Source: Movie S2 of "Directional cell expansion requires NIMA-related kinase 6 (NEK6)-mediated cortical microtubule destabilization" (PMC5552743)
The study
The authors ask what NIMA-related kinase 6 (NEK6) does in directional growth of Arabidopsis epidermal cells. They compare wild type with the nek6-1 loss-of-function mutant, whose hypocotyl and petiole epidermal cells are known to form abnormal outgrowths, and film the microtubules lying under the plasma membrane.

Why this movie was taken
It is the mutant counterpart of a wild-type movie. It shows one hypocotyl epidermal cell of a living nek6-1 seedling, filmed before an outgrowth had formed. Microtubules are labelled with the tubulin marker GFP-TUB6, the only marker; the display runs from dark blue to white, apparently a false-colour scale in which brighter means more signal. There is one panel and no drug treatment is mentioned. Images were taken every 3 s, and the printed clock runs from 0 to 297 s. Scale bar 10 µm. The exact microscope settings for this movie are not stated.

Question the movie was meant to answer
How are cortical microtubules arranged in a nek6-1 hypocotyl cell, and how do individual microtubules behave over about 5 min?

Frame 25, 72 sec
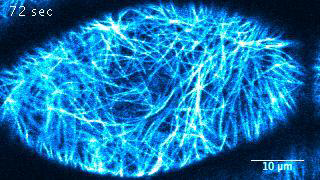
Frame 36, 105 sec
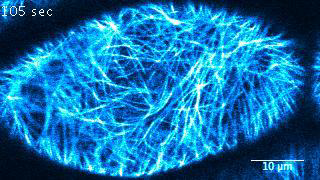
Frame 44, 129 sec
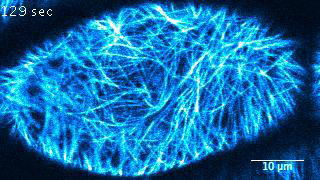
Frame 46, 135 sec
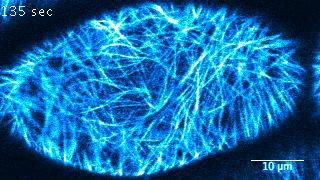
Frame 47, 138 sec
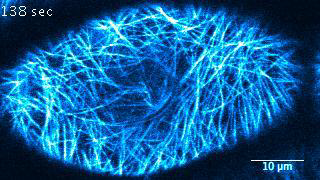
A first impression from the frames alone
A rounded microtubule-poor patch opens at the bending event and stays dark when the surrounding cortex comes into focus. At 75 to 84 s the bent filament borders a rounded dark patch. A patch of about 2 to 3 µm can then be followed at nearly the same place to about 150 s. At 138 to 144 s, when focus reaches the cortex and fine microtubules appear around it, this patch is still dark and strands skirt it. This qualifies the earlier reading that the dark regions were mainly cytoplasm beneath an intact cortex: at least this one looks like a real gap in the array. By inference, an organelle such as a plastid may have pressed against the membrane, pushed the microtubule aside and kept the patch clear. That is more specific than general streaming.

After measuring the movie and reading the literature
A short-lived gap in the cell's microtubule mesh
In one mutant plant cell a hole about 2.5 micrometres wide opened in the microtubule mesh beside a bowed filament, stayed dark for about a minute and was then crossed by new filaments, so it is a real, temporary gap, and nothing in the film shows whether an organelle made it.

The decisive test, an organelle marker or Z-stack, cannot be run on this single-channel, single-plane movie. What follows is one patch in one cell.

The first reader saw a rounded microtubule-poor patch open beside a bent filament, stay dark as the cortex came into focus, and suggested an organelle pressed there and kept it clear.

The patch is real. Grey level at one spot in the upper left of the cell falls from about 130-160 to 57 by frame 46 and recovers to 129 by frame 79. The dark centre shifts about 1.4 µm at frames 29-33, then rests. By eye, a bowed filament lies along its edge at frames 24-31. The darkening is local: among 53 discs at this end of the cell the median barely changes (0.95), while the patch drops to 0.61. It remains dark after the focus jump at frame 47, so at 138-150 s it is a gap in the cortical array.

Three results limit the story. First, the focus jump proves little: 22 of 22 openings seen just before it were also there after it. Second, the gap is not kept clear. A microtubule draws across from 144-150 s, within the reader's own window, and a second follows. Third, gaps that open and refill occur in the wild-type cell too: 6 here and 8 there at a modest depth, 2 and 2 at a stricter one. At the strictest, this patch is the only one (1 and 0). So its kind and duration are ordinary, while its depth is the extreme of the two cells.

The place needs correcting. The published bending event (Fig. 3a) is a crop of frames 16-29 centred about 6.5 µm away. That site also darkens, to 0.65, and refills by about frame 55.

What made the gap is untested. I favour remodelling of a loose, net-like array, about 60%. A plastid or vacuolar bulge is possible, about 30%: the outline is round, and the two most darkened sites both have a bent filament. Against it, my arc detector did not pick out the bowed filament, and microtubules later cross the spot.

In the parts I read and viewed, Figs 2, 3 and S1 included, the paper reports bent and detached microtubules but no such gap or organelle. The nearest other work is swinging, untethered microtubules in clasp-1 and depletion zones in transfer cells. What is new is one gap's time course.

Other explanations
(1) A tubulin-free body (plastid, vacuolar bulge) under the cortex at about f26-36 bowed the filament and left the gap. About 30%. For: rounded outline, 1.4 µm shift then rest, local darkening at 2 sites, each with a bent filament. Against: no organelle marker or Z-stack, so the decisive test cannot be run; the arc detector did not pick out the bowed filament (rank 38-66 of 82-86 at f23-29); microtubules cross from 144-150 s.
(2) Focus artefact with an intact cortex throughout. About 5%. Against: dark in focus at f47-51; only 2 sites, not the whole end, darken (53-disc median 0.95). For: sharpness falls slowly at f29-36 (6.3->5.9), so cortex and subcortex cannot be separated in those frames.
(3) A protected membrane domain, Ca2+ depletion zone or outgrowth site. About 5%. Against: microtubules enter it; it lies near a cell end, while the group's ABA paper abstract places protrusions mid-cell.

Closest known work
Nearest: PMC5552743 (source, opened in passages). Same movie; detached, swinging microtubules in net-like arrays; no gap dynamics or organelle. PMC5997327 (opened in passages): clasp-1 root meristem endoplasmic microtubules bend and swing after failing to tether, linked to cytoplasm and vacuole movement; different microtubules, organ and gene, no cortical gap. PMC4566988 (opened in passages): circular depletion zones, 488 nm in Vicia transfer cells, Ca2+-linked, larger ones cited elsewhere; those match a cell structure, this gap refills. PMC4464343 (opened in passages): ABA gives curved, whorled microtubules and outgrowths partly like nek6; no such gap in passages read. PMC13680970 (abstract only): organelles and flow move other organelles; no microtubule bending. Left as new: only the time course of one gap (n = 1) and its coincidence with a bowed filament.

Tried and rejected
Arc-with-clear-interior detector: did not single out the visible bowed filament at f23-29, so filament-bowing rests on viewing by eye. Radial filament displacement: locked on other ridges at 17-18 px, no value given. Opening counts per frame are higher in wild type (8.5 v 1.0-3.6 at r=7), but display contrast may differ, and 1 cell per genotype allows no genotype claim. The first version called the gap 'ordinary'; a check went partly against that, as its depth is the largest in the two cells, so the word is narrowed to its kind and duration. It also listed focus as about half likely to contribute early; a check (local darkening) lowers that. Eight searches found no paper with an organelle bowing a cortical microtubule or holding a gap open (titles and abstracts only).

